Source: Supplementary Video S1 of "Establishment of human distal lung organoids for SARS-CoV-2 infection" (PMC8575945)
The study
The authors grow three-dimensional organoids from fresh surgical samples of adult human distal lung parenchyma in a chemically defined medium, check which lung cell types they contain, and then use them as a model for SARS-CoV-2 infection.

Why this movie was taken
It is part of the basic description of the organoids in culture, cited before any infection experiment, so the organoid is presumably uninfected (the caption gives only the video's name and does not say). It is a single greyscale panel that looks like transmitted-light imaging, with no fluorescent marker or colour mentioned. One organoid nearly fills the field. There are 20 frames; no clock is printed, and the frame interval, total duration, donor and culture age are not given. The printed scale bar is 100 µm.

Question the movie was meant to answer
What does a live organoid look like in culture, and does anything in its wall or interior move or change during the recording, and if so where and how?

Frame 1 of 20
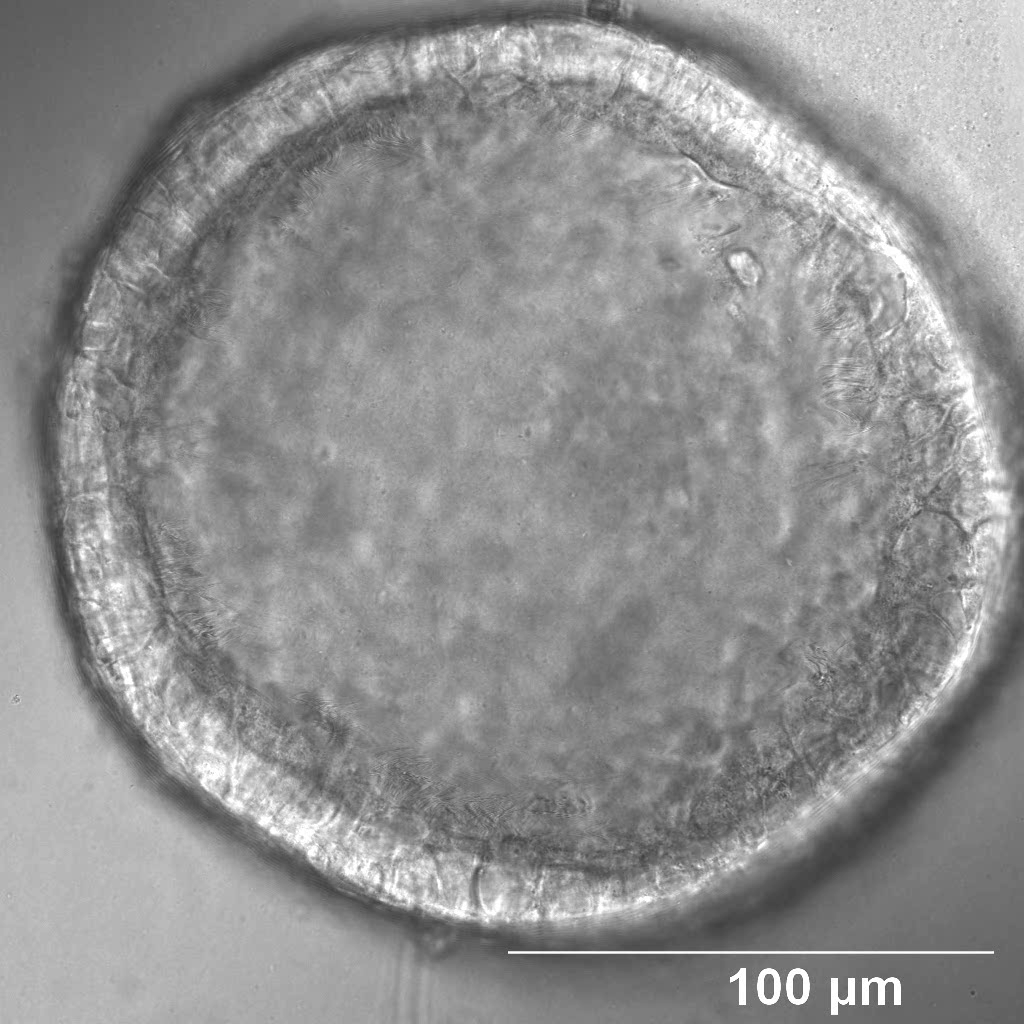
The adult human lung cells have built a closed epithelial sphere, nearly 200 µm across, around a lumen. In the wall the cells stand side by side, roughly 15–20 µm tall, with their lateral borders visible as fine radial lines; where the wall tilts toward us on one flank, cell outlines appear as rounded or polygonal profiles. Fine hair-like tufts project from much of the inner edge, the clearest reaching about 9 µm, and are most likely motile cilia. That places the apical surface inside and the basal surface against the surrounding medium or matrix, and suggests that this organoid has an airway-like, bronchiolar character rather than thin alveolar walls.

In airway epithelium, secretory cells release mucus and fluid, basal cells renew the layer, and dynein-driven cilia beat about ten times a second (about 12 Hz in human trachea, PMC7468155) to move that fluid. Without a marker, I cannot assign those other cell types here. The lumen holds a refractile body about 7 µm across with smaller fragments nearby, possibly shed cell material or mucus, which could act as natural tracers of flow.

The wall looks continuous and the lumen open, consistent with a healthy, differentiated organoid. A single frame cannot show beating; the next frames will test whether the tufts and luminal particles move.

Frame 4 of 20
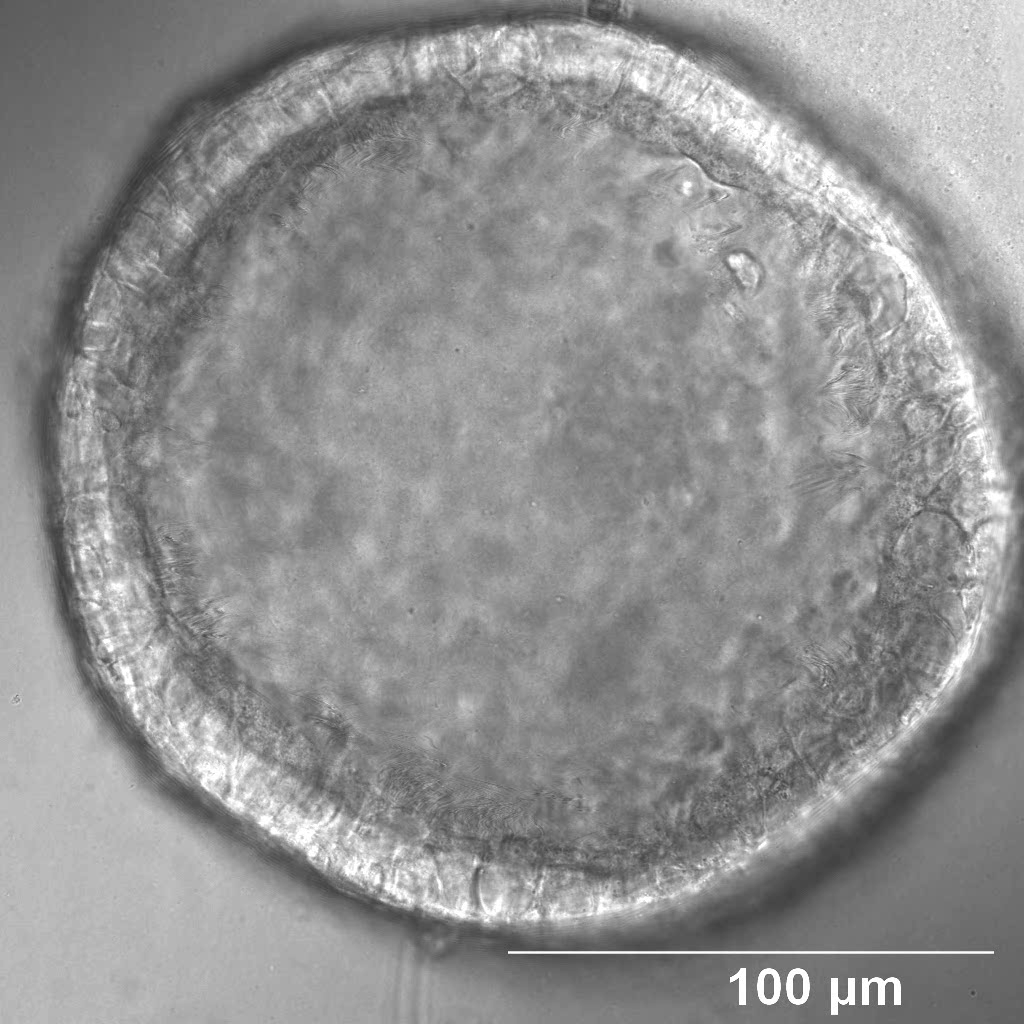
The ciliated cells are probably beating. The hair-like tufts on the inner edge take a different shape and tilt in each frame, while the lateral borders of the cells carrying them stay fixed to within about 0.1 µm. Within the organoid, movement is therefore confined to the apical surface and lumen, as expected if dynein bends the cilia while junctions and the basal matrix hold the epithelium still. Drift of the whole organoid would have shifted the wall too. The frames may be too far apart to resolve single strokes, so beat rate and direction remain unknown.

Specks of about 1 µm in the lumen sit in new places in every frame, though I cannot follow any one reliably. Specks in the liquid outside one flank also change places every frame, where no cilia are visible, so this jumping shows a freely mobile fluid but not yet ciliary flow; Brownian motion could explain it. The 7 µm body only wobbles in place, so it is probably tethered by mucus or to the wall, which makes it a poor flow tracer. A small refractile body becomes distinct beside the nearby apical fold and stays there in the next frame, perhaps debris caught among cilia or mucus.

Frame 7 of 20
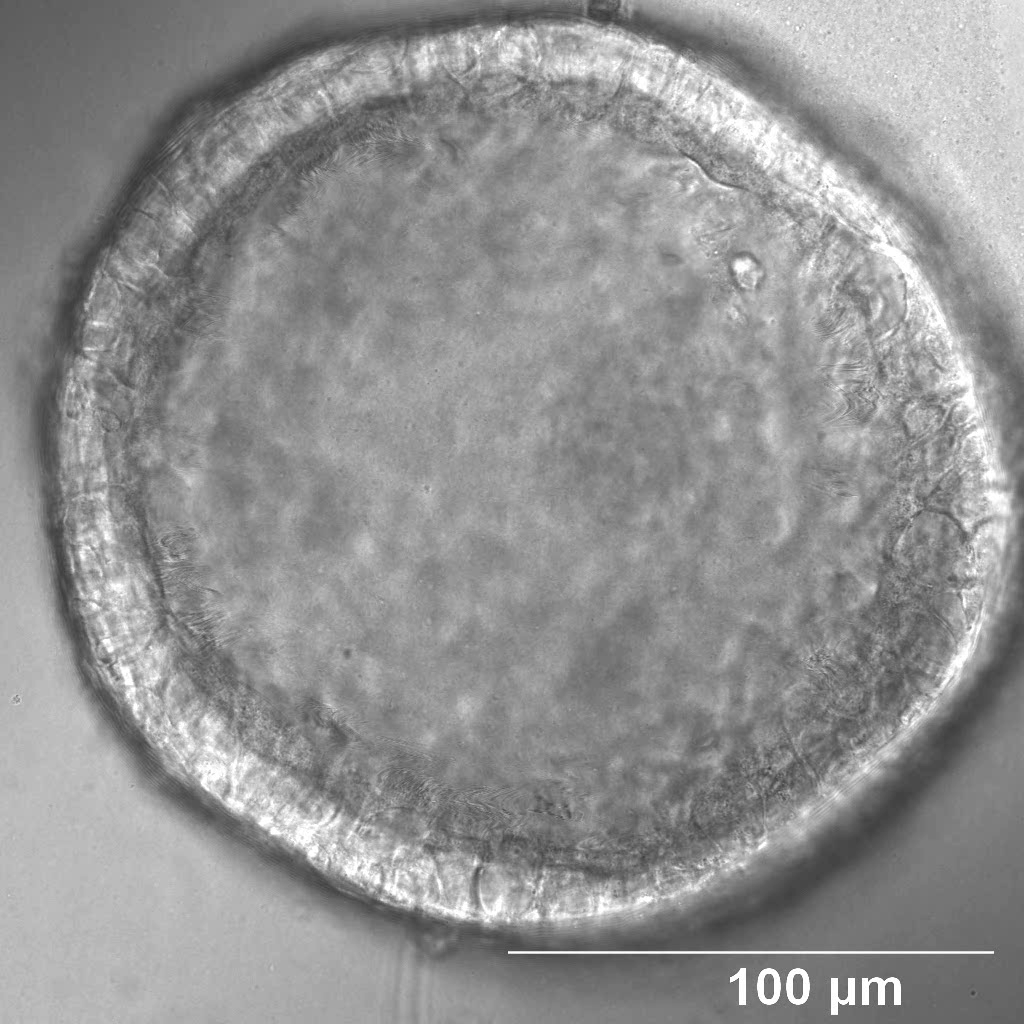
The cilia keep changing pose at fixed sites on the apical surface, which fits continued beating. On the flank facing the refractile body, one tuft is spread into the lumen as a clear fan at frame 4, is drawn together a frame later, opens partly at frame 6, then is gathered into shorter, blurrier strands. Within a tuft the cilia lie roughly parallel, so each cell's cilia probably move together, coupled through the fluid around them. I see no wave passing between cells, and sparse sampling could hide one. The cell borders beneath stay still, so the epithelium is not contracting or rearranging.

The small refractile body by the apical fold stays bright for one more frame, then dims and by frame 7 is a smear at the same site. It has probably turned or moved slightly in depth while still held there, since it is not carried off. The 7 µm body changes outline but stays put, which still suggests tethering, while the fine specks remain untrackable.

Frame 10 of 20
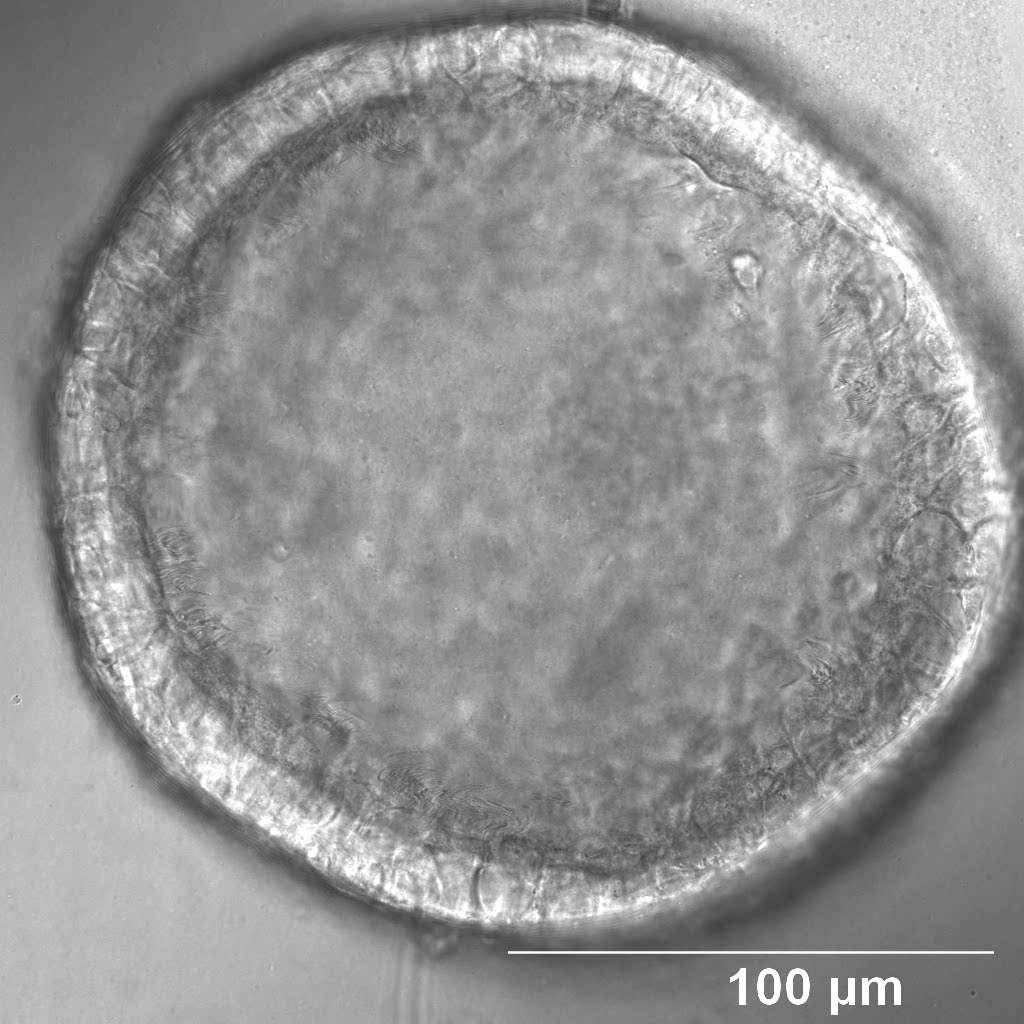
The ciliated cells keep changing pose and return to earlier ones, which strengthens the case for beating. The tuft that had become short and blurred by frame 7 darkens at frame 8 and extends into the lumen as a fan again by frames 9 and 10, much as at frame 4. A return like this fits dynein bending cilia back and forth, and argues against a one-way collapse. Several beats could pass unseen between frames, so the frames from one fan to the next are not a beat period.

Material near the apical surface is being rocked rather than carried away. The small refractile body by the fold is bright again in its old place at frame 8 and remains through frame 10, so it probably tilts in and out of focus while attached. The 7 µm body turns angular at frames 8 and 9, then regains almost its frame 7 outline, as expected of an elastic tether, perhaps mucus. Free specks in the lumen, by contrast, are in different places in each frame. The epithelial wall and its cell borders remain unchanged.

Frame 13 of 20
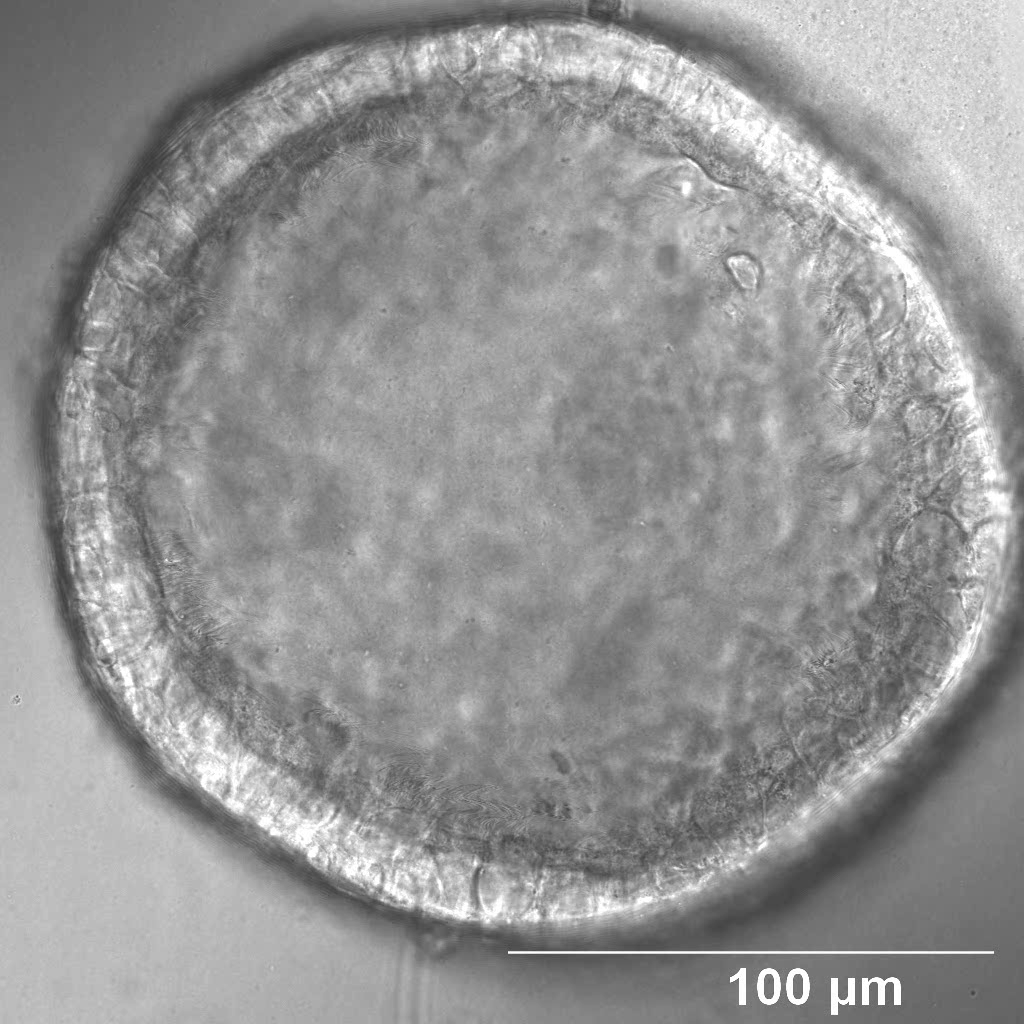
The ciliated cells have bent their tufts out of the fan pose again. On the flank facing the refractile body, the tuft's fan is already less distinct at frame 11, and by frames 12 and 13 its visible cilia are gathered into a few strands leaning to one side. This second retreat from the same site supports repeated beating, though sparse sampling could make a fast beat look slow. Elsewhere on the apical surface, cilia lie in neat, curved, parallel rows, fitting coordination within each tuft.

The tethered material is rocked with them: the 7 µm body keeps its rounded outline at frame 11, then is angular again at frames 12 and 13, as at frames 8 and 9. A neighbouring dark patch enlarges in place, probably another attached fragment tilting or changing focus. A larger, blurred, mottled patch deeper in the lumen, about 40 µm across, shifts as a unit by about 0.6 µm between frames 10 and 13; it is probably a loose mass of mucus or shed material, because the wall does not move with it.

One particle of a few micrometres may cross the lumen toward the far wall, with steps of roughly 20 and 31 µm in frames 11–13, perhaps starting as a ring near the opposite flank at frame 10. If it is one particle, that favours directed flow over Brownian motion.

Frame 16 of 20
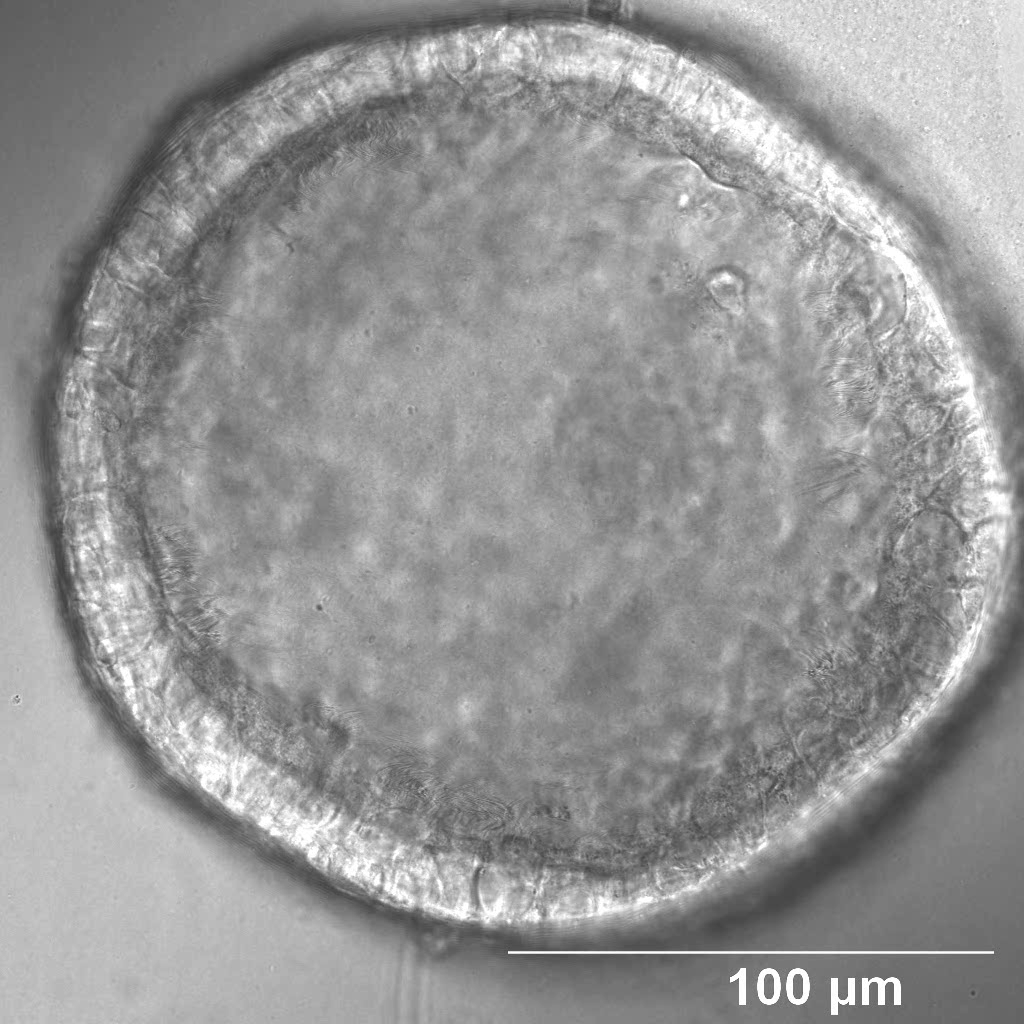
The mucus or debris tethered near the apical fold is displaced into the lumen, probably by cilia-driven fluid or by cilia pushing on it directly. The 7 µm body barely moves through frame 15, then shifts about 4–5 µm away from the wall by frame 16 and regains a rounder outline. The nearby dark patch shrinks and shifts with it by about 5 µm, and so do the granules between them, while the small refractile body by the fold moves only about 2 µm and the fold itself stays still. Displacement that grows with distance from the wall fits a compliant mucus strand anchored near the fold, though a slipping tether is also possible. The mottled patch deeper in the lumen also moves away from the fold, but only by about 0.5 µm, so the jump is local to the tethered material.

On the facing flank, the ciliated tuft spreads into a fan again by frame 16, supporting repeated beating. The elongated particle near the far wall is not clearly there after frame 13: a much thinner rod lies about 7 µm away at frame 14, then nothing similar, so I cannot confirm how its path ended. The epithelial wall remains unchanged.

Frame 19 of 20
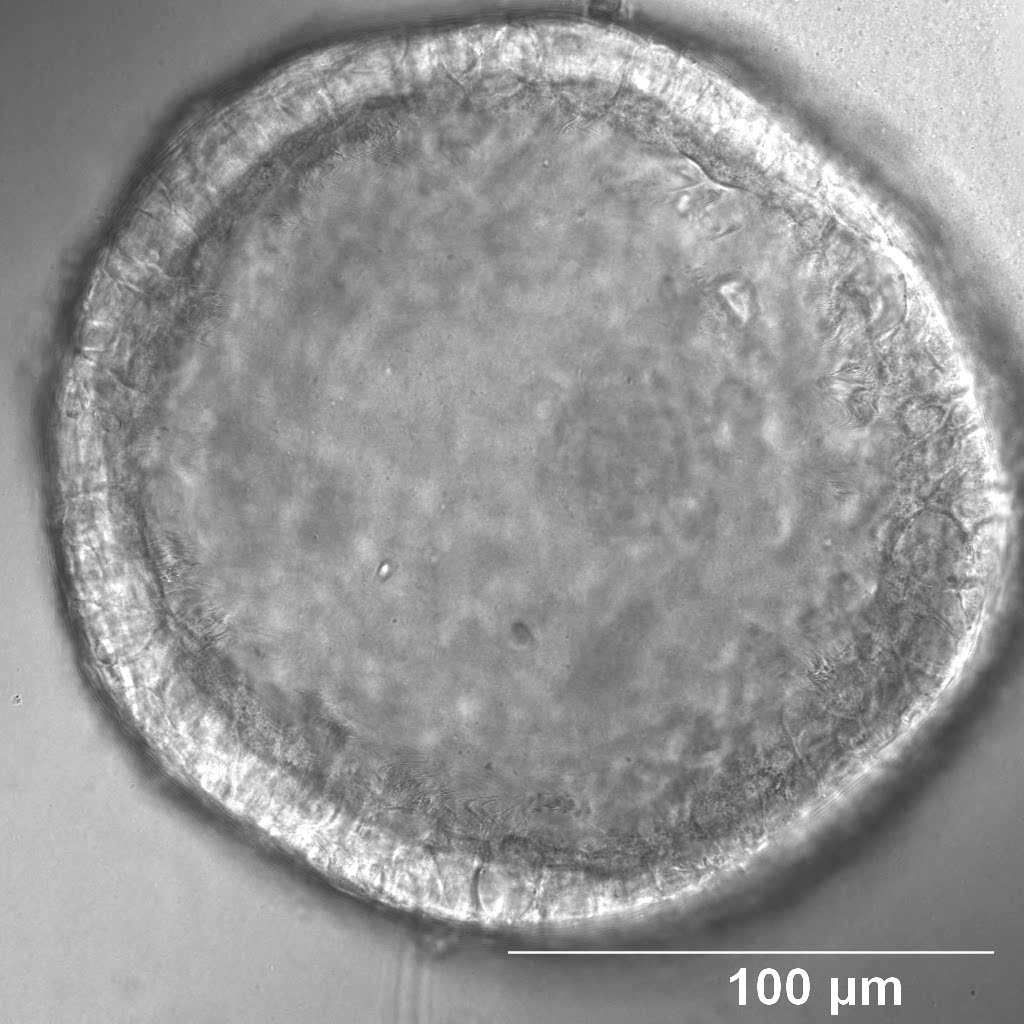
The fluid in the lumen is probably circulating, driven by cilia. Several particles a few micrometres across appear near the flank opposite the refractile body at frame 17, and a similar-looking bright and dark pair lies progressively deeper in the lumen at frames 18 and 19. If they are the same two, the bright one steps about 15 then 19 µm and the dark one about 32 then 23 µm, in the same general direction, with their gap widening from about 16 to 31 µm. The dark one's path nearly retraces that of the particle in frames 11–13, which suggests a lasting stream. Brownian motion would not be expected to send separate particles the same way along the same route, so this strengthens the case for directed flow.

The tethered 7 µm body moves only a further 2–3 µm by frame 17, becomes angular, then nearly stops, as if its anchor has tightened. The mottled patch beside it keeps creeping, about 0.7 µm in these three frames, over a wall that moves less than 0.1 µm. A curved outline shows beside the fold at frames 17 and 19 but not clearly at 18; fine streaks like it have come and gone there before, so it is probably beating cilia. On the facing flank, the ciliated tuft has lost its fan pose again, while neighbouring cilia bend sharply over an unchanged epithelium.

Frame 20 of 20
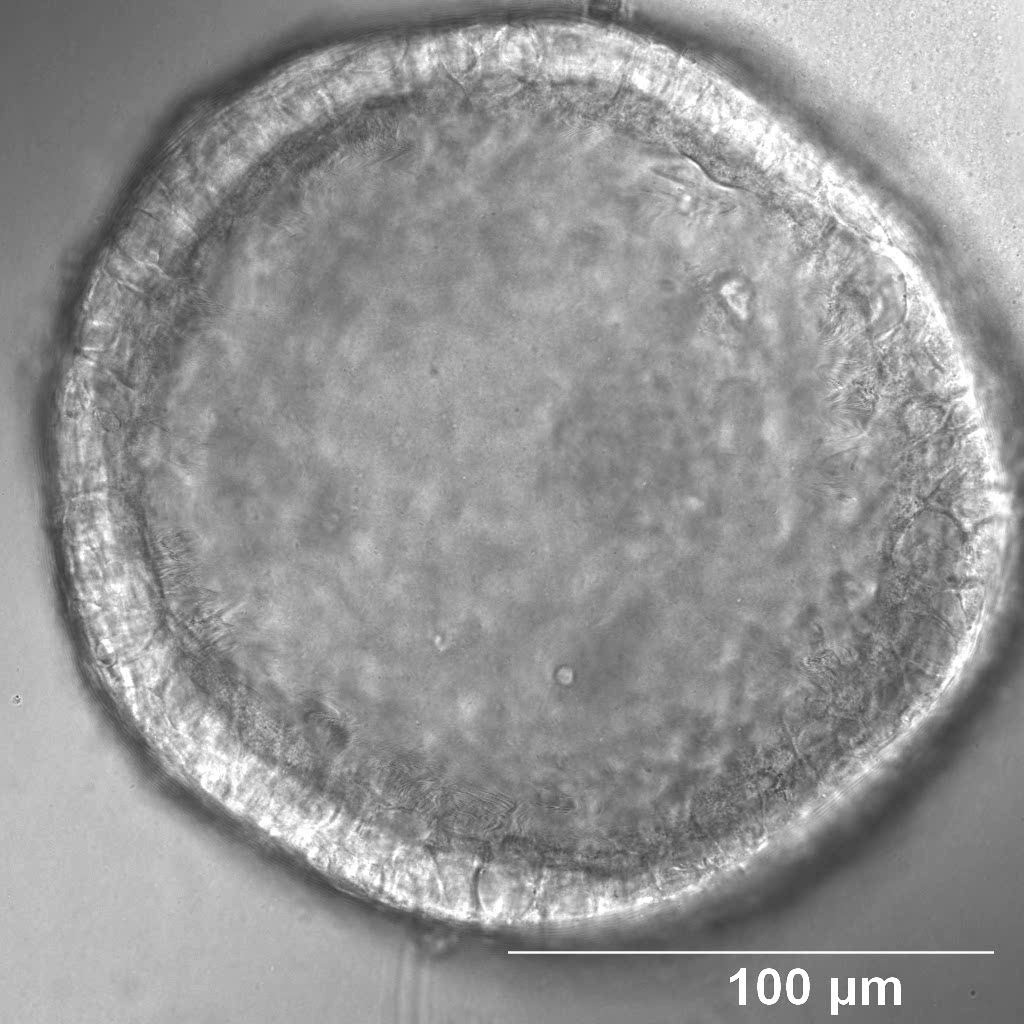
The lumen's fluid probably keeps circulating, driven by cilia, because the two particles take another step in the same general direction. If they are the same pair, one advances about 18 µm and the other about 13 µm, closing their gap from roughly 31 to 27 µm; the leading one has slowed with each step as it nears the far side, so flow probably varies across the lumen. One changes from a dark spot to a bright-centred ring and the other fades, so both may also be turning or moving in depth.

The ciliated cells near the refractile body have changed pose again: the sharp bend seen a frame ago is gone, but neighbouring groups of cilia now point in different directions, so they are probably at different phases of their stroke. The wall beneath is unchanged. The 7 µm body stays put and angular, consistent with a tightened tether. The curved outline beside the fold has faded, as expected of cilia rather than of a lasting anchor.

Overall, this organoid keeps a stable epithelial wall around a lumen with moving contents. Changing ciliary poses fit active beating, but consecutive frames catch almost unrelated poses, so its rate remains unknown.

